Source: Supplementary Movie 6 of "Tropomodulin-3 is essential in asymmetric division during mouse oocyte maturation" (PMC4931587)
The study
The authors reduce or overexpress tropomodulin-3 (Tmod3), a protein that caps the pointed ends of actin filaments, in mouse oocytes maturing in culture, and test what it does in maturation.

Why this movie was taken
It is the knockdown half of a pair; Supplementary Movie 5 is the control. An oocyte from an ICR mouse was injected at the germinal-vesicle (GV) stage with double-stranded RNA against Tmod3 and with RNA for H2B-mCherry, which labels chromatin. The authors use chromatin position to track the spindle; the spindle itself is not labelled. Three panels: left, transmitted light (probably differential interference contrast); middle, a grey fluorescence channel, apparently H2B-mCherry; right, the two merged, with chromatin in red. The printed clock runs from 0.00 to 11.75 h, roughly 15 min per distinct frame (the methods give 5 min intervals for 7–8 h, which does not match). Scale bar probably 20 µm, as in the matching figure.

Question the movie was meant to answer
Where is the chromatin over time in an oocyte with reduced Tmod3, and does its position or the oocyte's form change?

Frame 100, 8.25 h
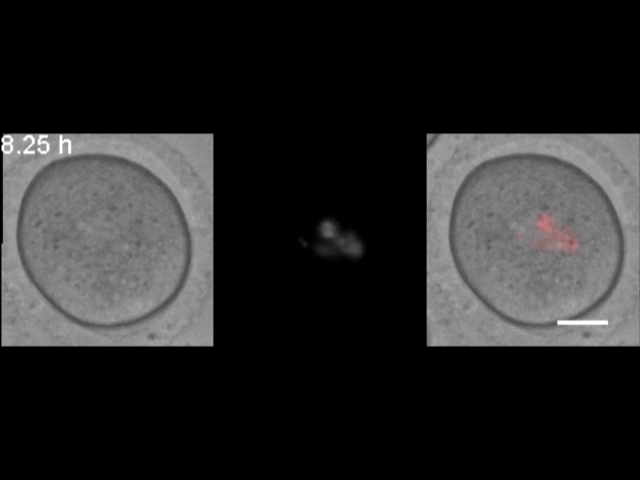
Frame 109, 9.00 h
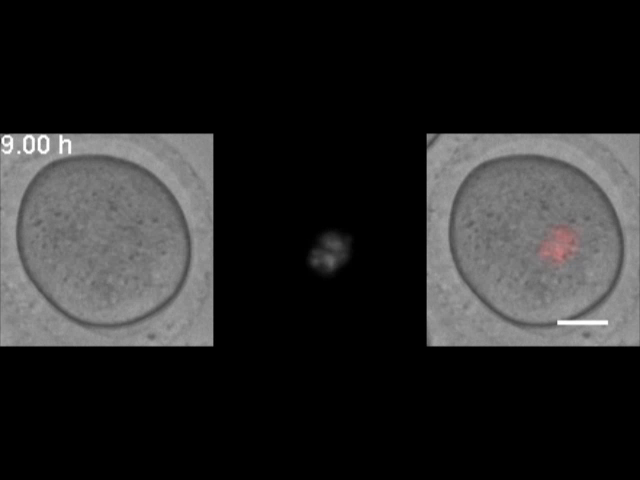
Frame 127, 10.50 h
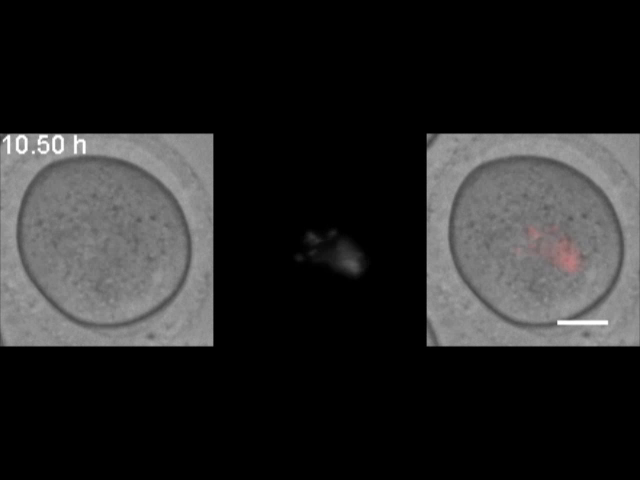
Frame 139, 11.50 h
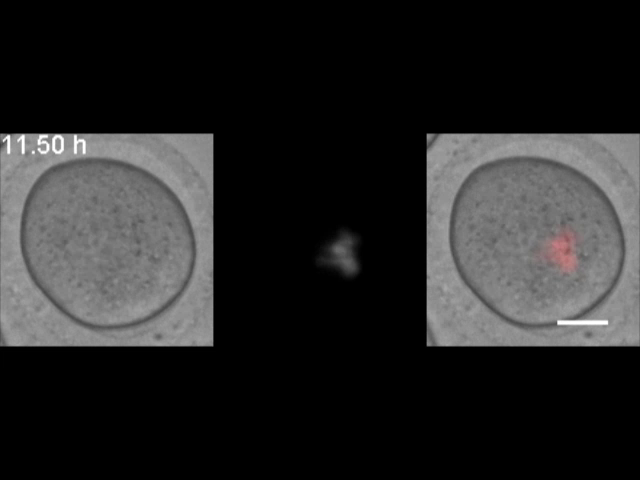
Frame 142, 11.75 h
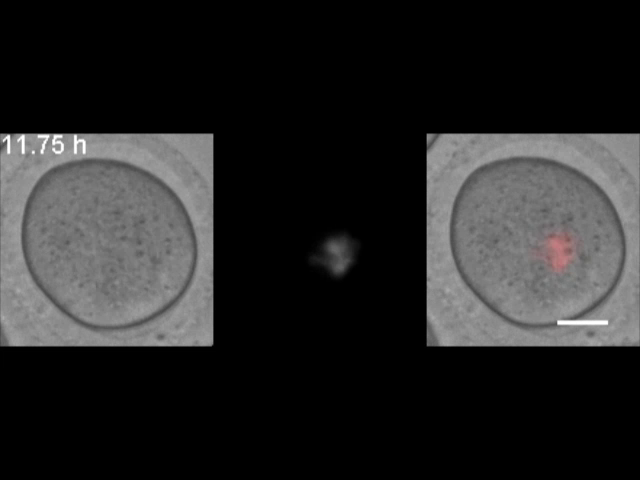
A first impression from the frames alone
Stray chromosomes appear almost only on the centre-facing end of the array, for about 4 h. Seen: projections or separate H2B-mCherry spots lie on the central side at 8.00-8.25 h, again at 9.50-10.50 h, as a side clump at 11.00 h, and as a faint tail at 11.50-11.75 h. No distinct spot is seen between the mass and the nearer cortex. Random misalignment should scatter chromosomes to both ends. Inference: the array has a lasting polarity, for example one well-focused pole and one weak pole, or attachments that are unstable on one side. In other work, cortical signals make the two halves of the mouse oocyte spindle unequal, so a spindle held part-way to the cortex might feel a partial signal. The main alternative is tilt: the cortical-side mass is blurred at 10.00-10.50 h while the strays are sharp, so strays on the far side could be hidden out of focus.

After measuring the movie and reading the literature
Stray chromosomes mostly on one side, two bouts
In one mouse egg cell lacking the actin-capping protein Tmod3, chromosomes that stray from the main group are seen mostly on the side facing the cell centre, but in two bouts rather than for four hours, and the single partly blurred image plane cannot rule out hidden strays on the other side.

This is one knockdown oocyte with two bouts of straying. The tests that would decide the cause (3D stacks, pole and kinetochore markers, more oocytes) cannot be run on this movie.

A mouse oocyte in meiosis I should gather its bivalents onto a plate and carry the spindle to the cortex. The control does this: its plate forms by about 4.7 h, moves out and divides, with no detached chromosome seen in later metaphase. The Tmod3-depleted oocyte does not. Its chromatin stalls 6.5-12 um from the cell centre and 21-29 um from the nearest in-plane cortex, and throws out separate spots.

The first reader said that strays appear almost only towards the cell centre for about four hours. The side holds in the visible plane: 28 spots outside the mass on the centre side against 4 on the cortical side, with the centre leading in 12 of 14 images that have any (28-50 against 4-8 across four definitions). The duration does not hold. Strays come in two bouts, about 7.75-8.25 h (to 8.75 h by looser definitions) and 9.75-11.0 h. Between them the mass is compact at 9.0 h and stretched both ways at 9.25-9.50 h; at 9.50 h the count goes the other way. Images share chromosomes, so this is nearer to two events than eighteen.

Whether the spindle is polarised cannot be told. The movie is a single z slice. The cortical half is less sharp in 16 of 18 images, and was so at 6.25-6.50 h, though not at 7.25-7.50 h. Strays copied to the cortical side survive mild blur; strong blur with a raised black level would hide them. The tested grey frames are over 93% exact zeros, and total light drops 20% between 9.00 and 9.75 h. Some chromatin may be out of view just when the bias is strongest.

If the bias is real, the cortex is a poor candidate: oocytes with a central spindle show no cortical Cdc42 cap (PMC3690527). The spindle itself is a better one. In mouse oocytes the pole that leads to the cortex carries more MTOC material early, and its half more tubulin (PMC6063951), so the centre-facing half could be weaker. That link is my inference.

The source paper plots only mean chromatin distance (Fig. 3F) and appears to show this oocyte in Fig. 3E without comment on alignment. Misalignment after disturbing the oocyte spindle is common in print. For reuse: grey and merged panels drift about 18 um apart, so position should not be read from the grey panel.

Verdict: real strays, a suggestive side, cause untested.

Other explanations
1. Intrinsic spindle polarity, with the weaker, MTOC-poor pole facing the centre (about 0.25 that it contributes). For: PMC6063951 reports more Cep192 at one pole from 1-2 h after NEBD, migration consistently towards that pole, and 1.27-fold more tubulin on the cortical half. The centre half would then be weaker before cortical contact. Against: the passages read do not report strays confined to one side; no pole is labelled here; 2 bouts in 1 cell.

2. Partial cortical Ran/CDC42 signal, the first reader's inference (about 0.05). Against: chromatin is 21-29 um from the nearest in-plane cortex, and PMC3690527 found no cortical Cdc42-GTP or N-WASP accumulation in prometaphase I oocytes with a central spindle. Cortex above or below the plane is unmeasured, so this is weakened, not excluded.

3. Chromosomes trailing a moving spindle (about 0.05). For: strays lie on the trailing side of the rightward shift at 5-8 h. Against: the larger bout comes at 9.75-11 h, when distance from the centre changes little (7.8-11.5 um).

4. Aborted anaphase (about 0.05). For: two clusters at 9.50 h. Against: no polar body, unequal clusters, merged again by 11.25 h.

5. Panel or compression artefact. Excluded for the strays themselves: the pattern is in grey and merge panels in successive distinct images.

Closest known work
Nearest: PMC6063951 (passages opened): mouse MI spindle poles are unequal before migration, and the richer pole leads to the cortex. Same: a centre/cortex difference within the spindle. Differs: it measures MTOCs, tubulin and bivalent orientation, not strays, and has no actin perturbation in the passages read. Left as new: only a suggestion, from 1 oocyte and 2 bouts, that strays favour the centre-facing side.

PMC5797964 (passages opened): HSET overexpression leaves chromosomes off the plate in 40% of oocytes. Same: lasting misalignment in MI. Differs: no centre-versus-cortex bias in the passages read; different cause.

PMC10987117 (passages opened): RNF20, which recruits TPM3 to centromeres and poles; its loss gives about 85% misaligned oocytes. Same: links an actin-filament protein to MI misalignment. Differs: no side bias in the passages read.

PMC3690527 (passages opened): no cortical Cdc42 cap with a central spindle; argues against the cortical reading.

PMC6789129 and PMC10807755 (search abstracts only): spindle actin and chromosome segregation; background.

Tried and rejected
- First cell segmentation (dark-rim labelling) caught only an arc of the rim (about 2,000 px), so its angles and offsets are wrong; replaced by the ellipse fit in a check.
- Count of all bright spots >6 um out (51 against 20) mixes strays with structure in the mass; replaced by spots outside the mass under four definitions (28-50 against 4-8). That count also depends on which cluster is called the mass, at 9.50 h especially.
- A speck in the grey panel as drift reference: usable only to about 5.75 h.
- DIC texture to find the granule-free spindle zone: too noisy to place a pole.
- Skew in control Movie 5: near 0 for most of metaphase; -0.72 and -1.05 at about 6.9-7.2 h with no detached spots, so skew alone is not proof of strays.
- Mirror-and-blur test limits hidden strays but cannot exclude them, since the black clip is unknown.
- Ten searches found no report of strays confined to one pole in mouse MI; a title and abstract search, so absence is weak.

